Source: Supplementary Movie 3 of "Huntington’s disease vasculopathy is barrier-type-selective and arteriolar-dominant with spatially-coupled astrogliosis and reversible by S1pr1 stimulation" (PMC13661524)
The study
The authors use two-photon microscopy through a cranial window in living, anaesthetised mice to examine how blood-borne tracers behave at different types of cortical vessel. They compare R6/2 mice, which carry the human mutant huntingtin gene and are imaged at 23-24 weeks (late-stage disease), with wild-type (WT) mice.

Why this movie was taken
It follows albumin tagged with Alexa Fluor 488 (BSA-A488, green) after a single injection into the blood, which also makes the vessels visible. Red is the second emission channel; the paper describes non-specific tissue autofluorescence there, which is probably what the red shows. Three panels, left to right: WT; R6/2; WT positive control, in which a laser was used to let circulating albumin out into the perivascular space (when this was done is not stated). The square inset in each panel magnifies the boxed area. The printed clock runs from 0.0 to 112.5 min; stacks were taken every 7.5 min. Scale bars 20 µm, insets 10 µm.

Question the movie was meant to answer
What happens to the green albumin signal in and around the vessels over time, and does it differ among the three panels?

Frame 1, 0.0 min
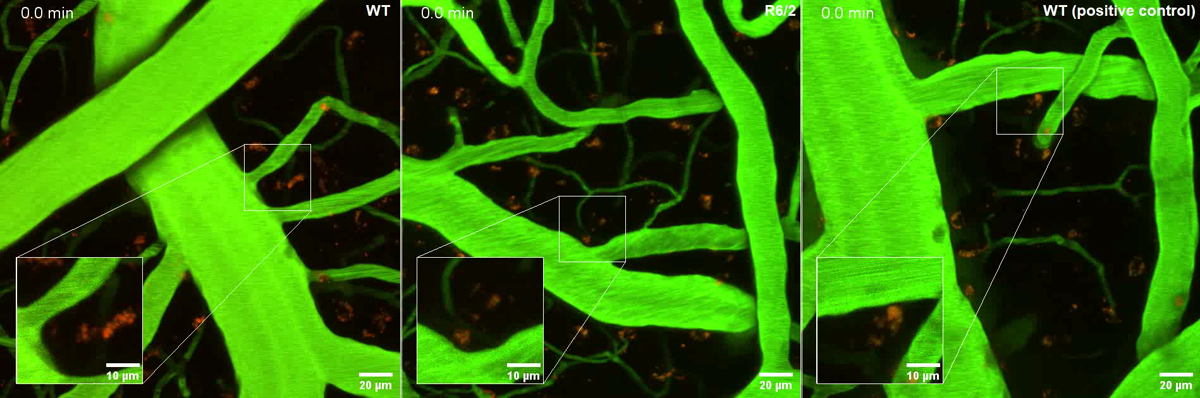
The plasma in all three cortices carries BSA-A488, so the signal fills the blood space of a branching network, from surface-type vessels tens of micrometres across down to capillaries only a few micrometres wide. Streaks along the larger vessels probably come from flowing blood cells, which exclude the albumin. A rounded unlabelled spot at the edge of the control's large vessel could be a leukocyte on the wall.

Albumin is normally held in by endothelial cells, whose tight junctions close the gaps between cells and whose low rate of vesicle transport limits passage through them. Pericytes or smooth muscle, basement membrane and astrocyte endfeet surround this layer, and larger vessels also have a perivascular space where escaped albumin could collect. The experiment asks whether late-stage mutant huntingtin weakens this restraint; the laser-injured WT shows what leakage would look like.

At the start, WT and R6/2 vessels hold albumin behind sharp edges, with dark tissue outside, including in the insets. The control's inset vessel is also sharply bounded, but a faint haze flanks its large vessel; this could be early escape or out-of-focus vessel light. The scattered extravascular specks are probably autofluorescent cell material. One time point cannot exclude slow leakage.

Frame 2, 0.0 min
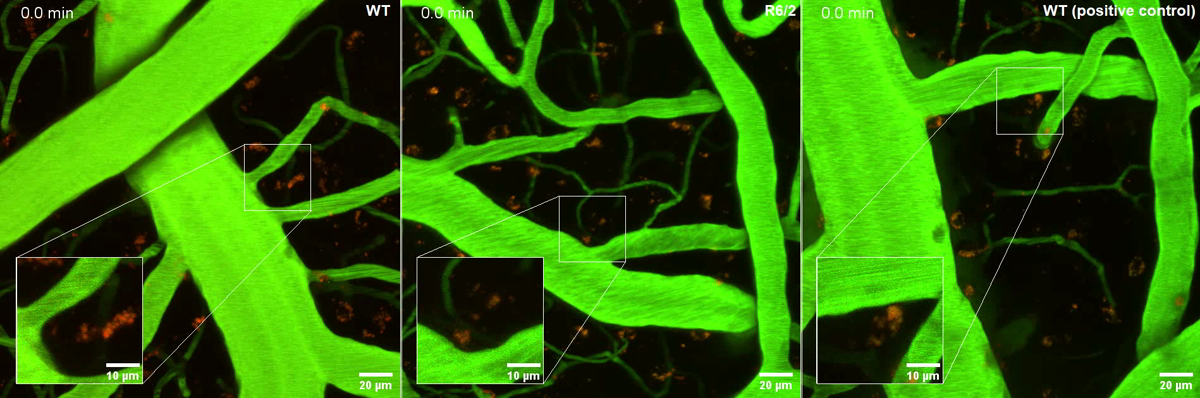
The albumin distribution has not visibly changed in any of the three cortices, as expected with the clock still at 0.0 min: this is the same time point, so it says nothing about leak rate. Plasma albumin still fills the R6/2 vessels up to a sharp wall, with dark tissue beside both the wide vessel and the capillary branches next to it, and the WT vessels are equally well bounded. Fine differences in the texture inside the vessels do not show a change in blood flow.

In the control, the wedge of tissue enclosed by the large vessel and its branch is dimly and evenly labelled, more so than the tissue beside the R6/2 vessels. This could be albumin already outside the wall, or light from vessel above or below the focal plane. Escaped albumin should build up or spread in later stacks, whereas out-of-focus light should simply follow vessel brightness.

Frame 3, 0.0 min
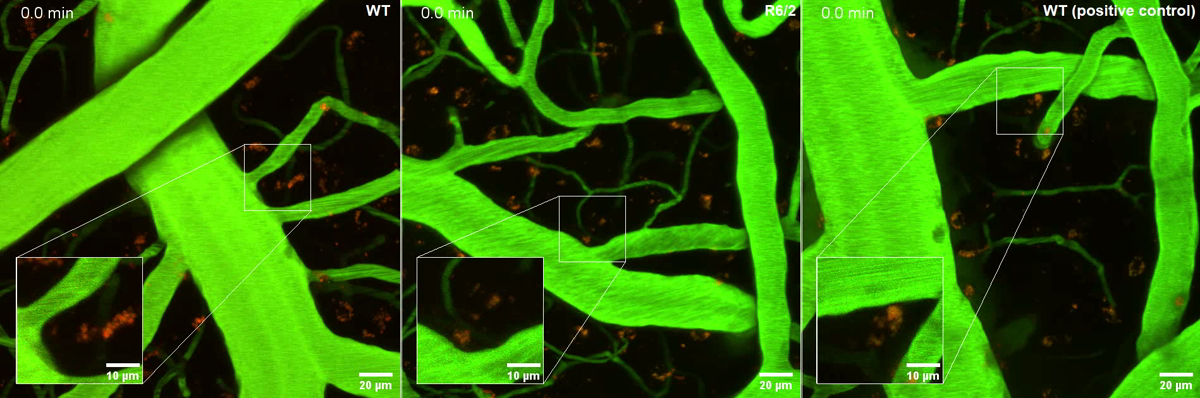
No biological time has passed, because the clock still reads 0.0 min, and albumin sits exactly where it did in all three cortices. The blood-filled vessels of the WT and R6/2 mice remain sharply bounded, and the control's inset vessel still borders dark tissue, so no albumin has visibly collected along that stretch of wall. This is the baseline against which any later perivascular signal should be judged.

The rounded unlabelled spot at the edge of the control's large vessel is also in the same place, but a repeated time point cannot show whether it is a leukocyte stuck to the endothelium or a cell caught in passing; it would have to persist into a later stack to support adhesion. The dim label in the tissue wedge beside that vessel is likewise unchanged, so its origin is still open.

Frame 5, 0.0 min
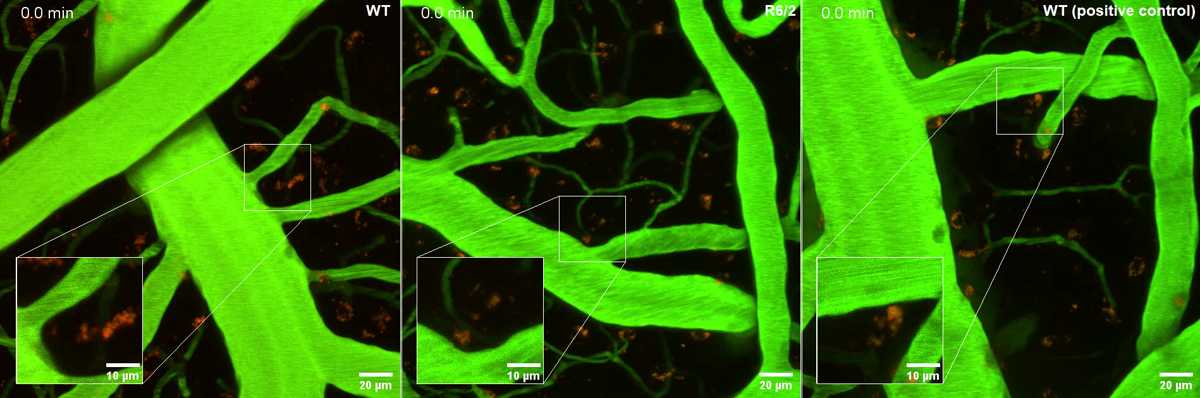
The system has not moved on: the clock still reads 0.0 min, so BSA-A488 remains where it was in all three cortices, and nothing here bears on how fast albumin crosses the vessel wall. Plasma in the WT and R6/2 vessels still ends abruptly at the wall, with no rim of albumin outside it.

Where the two wide WT vessels cross, the lower one dims beside the upper one. This is probably shadowing by the blood-filled vessel above, or the lower vessel dipping out of focus, rather than a loss of albumin from its plasma. The dark strip alongside the upper vessel also shows that no albumin has visibly pooled next to its wall at baseline. The control's faint haze and the unlabelled spot at its large vessel's edge are unchanged, so both remain unexplained until the clock moves on.

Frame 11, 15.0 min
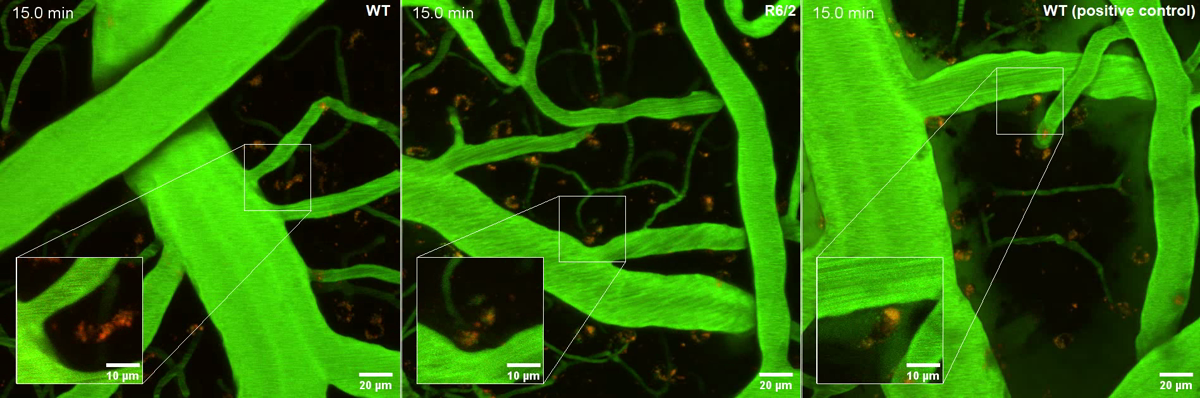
Albumin is leaving the blood in the laser-injured control and collecting outside the larger vessels. By 15 min a broad, dim band of BSA-A488 flanks the large vessel, its branch and the vessel opposite, while their plasma has dimmed by about a tenth. Out-of-focus light therefore cannot explain the increase, and the faint haze at 0.0 min was probably early escape.

The escaped albumin does not fade smoothly into the tissue. It fills a zone with a scalloped inner border, and the tissue around the fine capillaries between these vessels stays dark. It is probably spreading along a connected perivascular space, with the astrocyte endfeet and their basement membrane slowing entry into the parenchyma. A small dark oval within the band may be a cell that excludes albumin.

The WT and R6/2 vessels still border dark tissue, so neither shows comparable leakage. The unlabelled spot in the control's large vessel has left its first position, and a similar one now lies about 50 µm along the same wall, toward the branch. If it is the same cell, it covered at least 3.4 µm/min, far too slow to be carried by blood; it is probably a leukocyte crawling on the endothelium, as patrolling monocytes do at several to tens of µm/min (PMC8485030).

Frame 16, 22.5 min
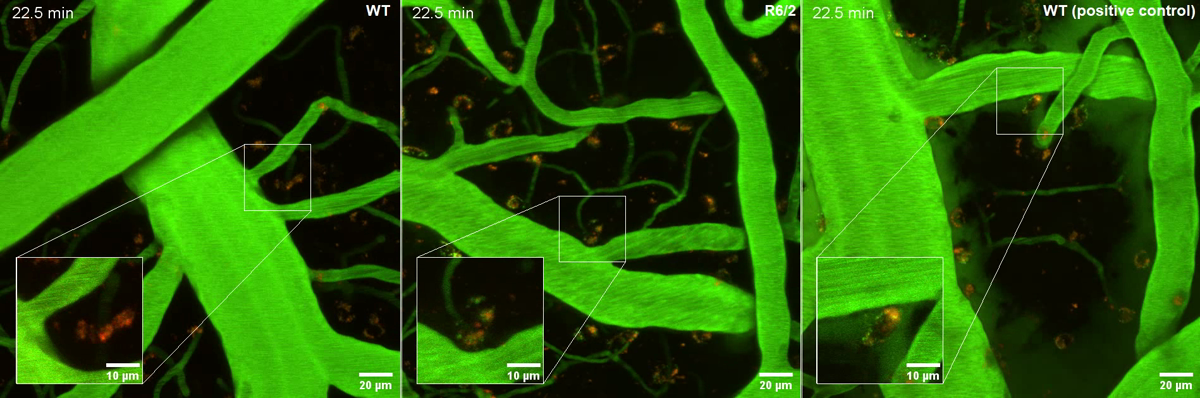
The control's escaped albumin now seems to be held rather than advancing quickly. The BSA-A488 band beside the large vessel, its branch and the vessel opposite keeps nearly the same scalloped border at 22.5 min and brightens only by about a sixth, while the tissue around the fine capillaries stays dark. After the steep gain by 15 min, this suggests that the injured wall now leaks less or that the space receiving the albumin has a boundary that slows it.

Cells lying in this band are starting to take albumin in: the control's inset cell and others along the vessels gain small BSA-A488 puncta around their autofluorescent granules. The crawling, probably leukocytic, cell has moved on about 28 µm, past the branch point and away from the wall's edge, at the same pace of roughly 3-4 µm/min.

WT and R6/2 endothelium still shows no bulk leak, with dark tissue right up to the vessel walls. In the R6/2 inset, the specks beside the vessel carry slightly more signal in the albumin channel, including a few faint puncta. A perivascular cell could be taking up traces of albumin, but a small shift in depth could also contribute; continued brightening would favour uptake. The upper WT vessel is slightly dimmer, too little to establish albumin clearance from plasma.

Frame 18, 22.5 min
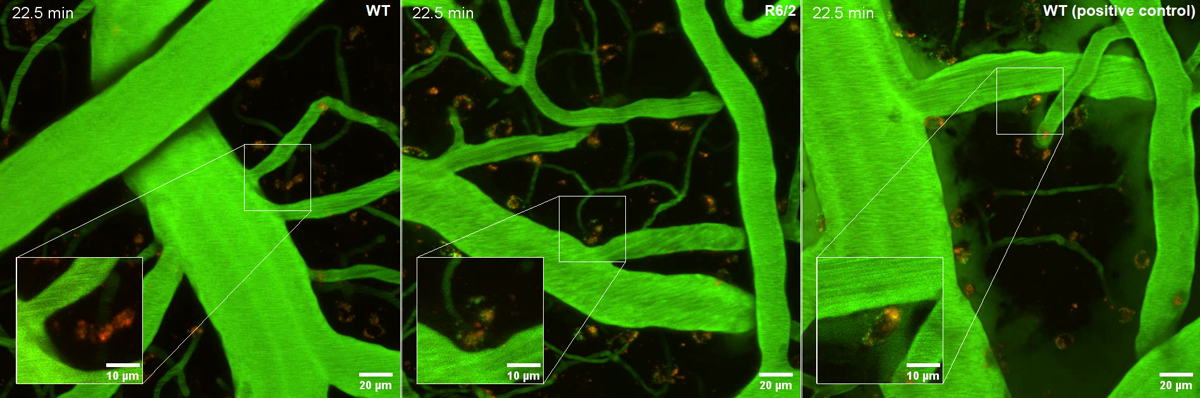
No biological time has passed: the clock still reads 22.5 min, and albumin sits where it did in all three cortices. The control's apparent hold therefore gains no support here; a steady band must be seen in a later stack.

Within the control, the escaped BSA-A488 is fairly even alongside several vessels, with no bright plume marking a leak site. The albumin has probably spread through a shared space from a breach that cannot be placed here, so not every bordering vessel need be leaking. The capillaries crossing the unlabelled tissue still carry tracer without a halo, so they show no visible leak of their own.

Several autofluorescent specks form rings around dark centres, probably granules such as lipofuscin around a cell nucleus. Because such cells occur in all three cortices, the similar specks in the R6/2 inset are weak evidence for albumin uptake. WT and R6/2 vessels still border dark tissue.

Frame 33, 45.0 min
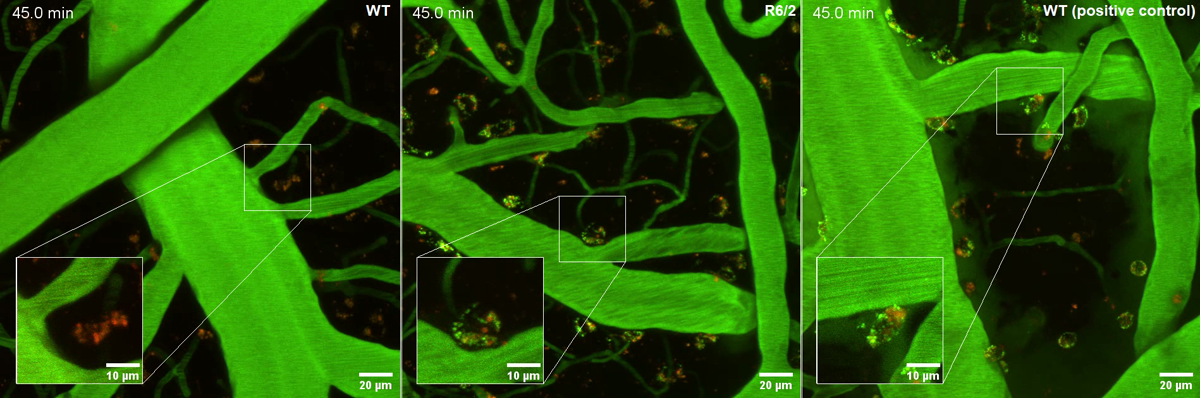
Perivascular cells in the R6/2 cortex are now taking up albumin and concentrating it in small compartments. In the inset cell beside the vessel, faint signal at 22.5 min becomes discrete BSA-A488 puncta by 45 min, arranged around a dark centre that is probably the nucleus, and neighbouring cells brighten too. Plasma has dimmed meanwhile, and the autofluorescent WT inset cell gains no such puncta, so my earlier doubt about R6/2 uptake now looks too cautious.

The puncta are probably endosomes or lysosomes. Macrophages are good candidates: in ApoM-deficient mice, the brain cells that gathered blood-borne BSA-Alexa 488 carried macrophage rather than microglial or astrocyte markers (PMC6877292), but no marker identifies them here. With R6/2 tissue otherwise dark, albumin may be escaping in traces and being captured quickly, perhaps after vesicle transport across the endothelium. Greater cellular uptake is an alternative.

In the control, the puncta already starting at 22.5 min multiply in cells bathed in escaped albumin, showing that extravascular albumin can feed this uptake. The band keeps its scalloped border, supporting confinement. The unlabelled cell in the large vessel has crossed it and left the field, which fits a leukocyte crawling on the wall.

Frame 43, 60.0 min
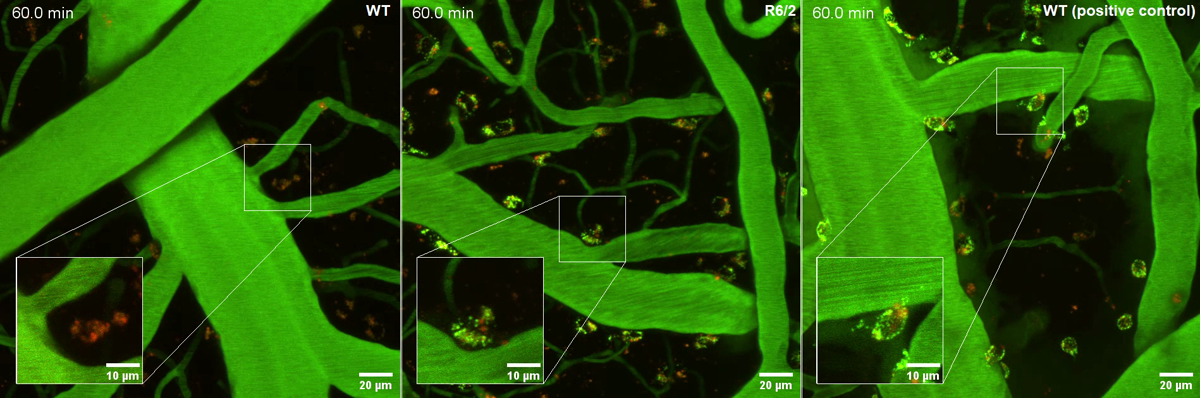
Perivascular cells in the R6/2 cortex keep accumulating albumin. From 45 to 60 min the BSA-A488 puncta in the inset cell brighten around the same dark centre, and neighbours along the larger vessels brighten too. Plasma signal does not rise with them, so the cells are probably retaining albumin faster than they degrade or release it. They stay in place, which suggests resident cells rather than newly arriving leukocytes. The WT inset cell remains only autofluorescent although its vessels are still full of tracer, so a lack of circulating albumin cannot explain the difference.

In the control, the cells brighten strongly while the extravascular band beside the vessels loses about a seventh of its signal. Plasma dims by about half that proportion, so part of the fading could be bleaching or a falling supply from blood; the rest suggests that loss now slightly exceeds fresh leakage, perhaps through cellular uptake, perivascular drainage and dilution. R6/2 tissue still shows no diffuse band, which fits small amounts of escaped albumin being captured quickly, although greater endocytic activity could also contribute.

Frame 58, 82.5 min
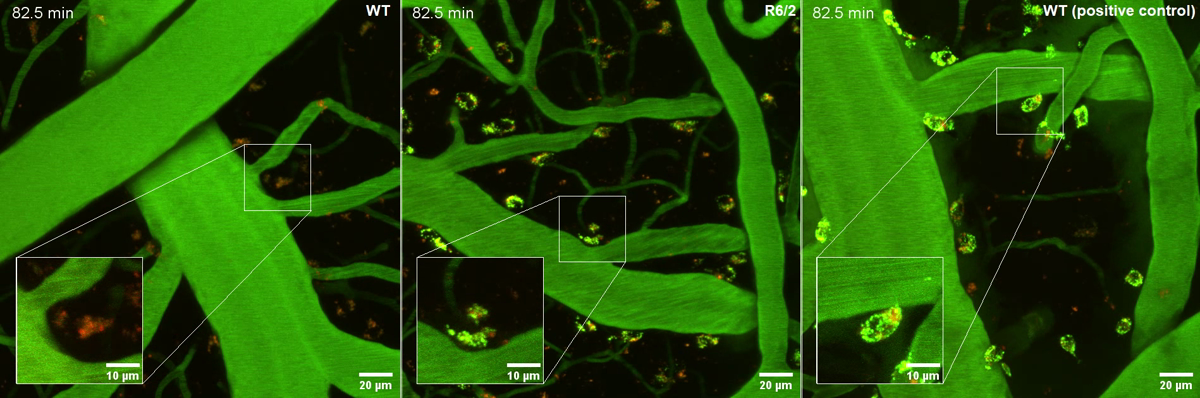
Perivascular cells in the R6/2 cortex go on storing albumin at 82.5 min, so uptake still outpaces breakdown or release. In the inset cell, the BSA-A488 puncta are brighter and have merged into clumps, one forming a crescent against the vessel wall. This probably reflects endosomes fusing and delivering cargo to lysosomes, although a small depth shift could also change the pattern. Brightening is strongest in cells along or near the wider vessels, while many specks among the capillaries remain mainly autofluorescent. That fits cells in a perivascular space, which larger vessels have, but does not show where albumin crosses.

The control's inset cell is now packed with bright albumin around a dark centre, probably its nucleus, while the surrounding band remains faint. Its cells are therefore concentrating albumin, not merely being outlined by it.

WT cortex is not free of uptake. Where the two wide WT vessels cross, a cell barely detectable at 60 min now carries an arc of albumin with little autofluorescence, whereas the inset cell stays almost wholly autofluorescent. In other work, WT endothelium too forms vesicles from circulating albumin (PMC10228387). The difference from R6/2 is therefore one of how many cells load and how early; leakage and greater endocytosis remain unseparated.

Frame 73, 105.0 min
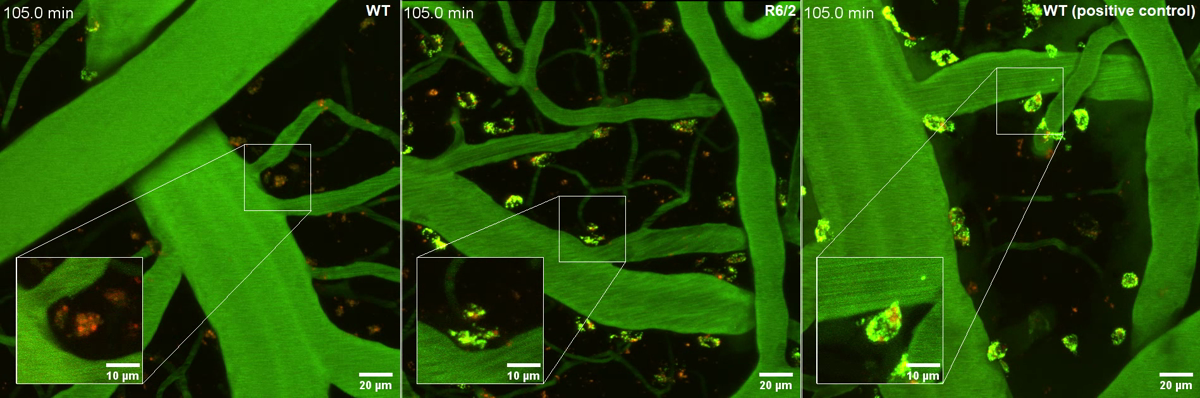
Perivascular cells in the control keep concentrating albumin between 82.5 and 105 min. The inset cell's BSA-A488 puncta are now crowded so densely that its dark centre is partly hidden, and the cell has changed from oblong to rounder, with a broader taper toward the vessel. Two cells beside the large vessel, apart at 82.5 min, have drawn together by a few micrometres and now touch, while an autofluorescent cell nearby stays put, so tissue drift is unlikely. My earlier phrase "stay in place" holds only loosely: these cells can creep and reshape, as macrophages do, though this does not establish their identity.

In the R6/2 inset, the cell's stored albumin has been rearranged more than increased, perhaps as endosomes and lysosomes move or as uptake nears balance with breakdown, although the brightest clumps are near the display limit and could hide further gain. Some neighbours still brighten. R6/2 tissue still shows no diffuse leak.

The WT inset cell remains autofluorescent, but the cell where the two wide vessels cross has filled with a ring of albumin puncta, and another beside the lower vessel now carries a bright crescent. WT uptake is thus low and late rather than absent.

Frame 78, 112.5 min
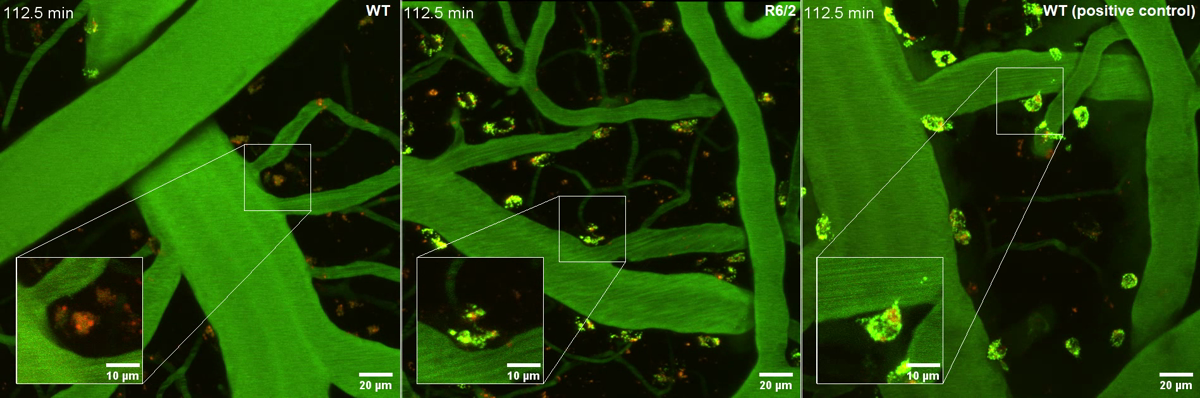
Perivascular cells in the control keep reshaping while holding their albumin. By 112.5 min the inset cell's end nearest the vessel has drawn out into a thinner tip that reaches over the wall, and the row of BSA-A488 puncta on its other side now joins the cell body, probably vesicles inside a fine process. Such probing suits a macrophage but does not prove identity. The two cells that met beside the large vessel remain in contact. A punctum over the branch vessel stays close to its place and gains a smaller companion, so it is probably in or on the wall rather than in flowing blood. In other work, endothelial cells form such puncta from circulating albumin and the puncta move along the wall (PMC10228387).

The control's plasma in all its larger vessels, its extravascular band and its loaded cells dim together by roughly 15-25% within one interval, while WT and R6/2 plasma barely changes. A shift in depth or optical conditions is likelier than sudden plasma clearance or loss of cargo.

The R6/2 inset cell's puncta change little, which fits near-balance between uptake and breakdown, and the surrounding tissue still shows no diffuse albumin. The WT inset cell remains autofluorescent beside tracer-filled plasma. Thus R6/2 resembles the control in cellular albumin storage, but not in visible bulk leakage.

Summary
Endothelium keeps most albumin in the blood, and cells beside the vessels capture some of what escapes. At 0.0 min, BSA-A488 filled sharply bounded vessels in all three cortices, with only a faint haze in the laser-injured control. By 15 min the control had leaked albumin into a scalloped band beside its larger vessels. The band peaked around 22.5 min and then faded gradually, partly in step with plasma, while cells within it concentrated albumin into puncta, first seen by 22.5 min and dense by 105-112.5 min. R6/2 perivascular cells showed traces at 22.5 min, distinct puncta by 45 min and bright clumps by 82.5 min, without a visible extravascular band. Most WT cells stayed autofluorescent, but one where the two wide vessels cross took up albumin from about 60 min, and a second was loaded by 105 min. Plasma dimmed by about a third to two fifths by 105 min in all three cortices, through albumin loss from blood, bleaching or both. Cells brightened meanwhile, so they were accumulating cargo, probably in endosomes and lysosomes. The control's extra drop at 112.5 min affected vessels, band and cells together, so it is probably optical.

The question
The panels clearly differ. WT albumin stayed almost entirely in vessels (0.0-112.5 min), apart from late uptake by a couple of cells; a very faint, even rise of WT tissue signal after about 50 min occurred in both channels and is unexplained. R6/2 albumin also stayed within sharp walls but built up in many perivascular cells, clearly from 45 min onward. The control showed both a diffuse leak (15-22.5 min) and strong cellular accumulation (60-112.5 min). The movie therefore answers what happens to the signal, for one field per condition. It only partly answers whether the R6/2 barrier is weaker: trace albumin leakage and greater endocytosis would look alike, and neither the crossing route nor the cell type is shown. In ApoM-deficient mice, macrophages were the cells that took up such albumin (PMC6877292). The control shows that escaped albumin can feed such uptake.

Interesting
First, R6/2 cells loaded on a timescale similar to the control's, although only the control had a visible albumin band. They may capture trace leakage very efficiently. I am confident of the pattern, not the cause. Delivering albumin directly to the perivascular space in WT and R6/2 would compare uptake; electron microscopy of labelled albumin could reveal endothelial vesicles or open junctions.

Second, the control's band kept its border, then faded somewhat faster than plasma between 22.5 and 75 min as cells brightened. A perivascular boundary probably confines albumin; uptake and drainage may remove it, but I am less sure, because bleaching and a falling blood supply would also dim the band. Labelling astrocyte endfeet and depleting macrophages would test both.

Third, cells on both sides of the wall move. In the control's large vessel an unlabelled cell advanced at roughly 3-6 µm/min from 0.0 to 37.5 min, first along the wall and then across the vessel; it is probably one crawling leukocyte, though sampling is sparse and another appeared at 52.5 min. Outside the wall, the WT inset cell's granules changed from an elongated cluster at 22.5 min to a compact clump at 112.5 min, while control cells tapered and touched. This could be normal surveillance or a response to injury or imaging; depth shifts may contribute. Leukocyte and CD206 or Lyve1 labels, with faster stacks and lower laser exposure, would help.

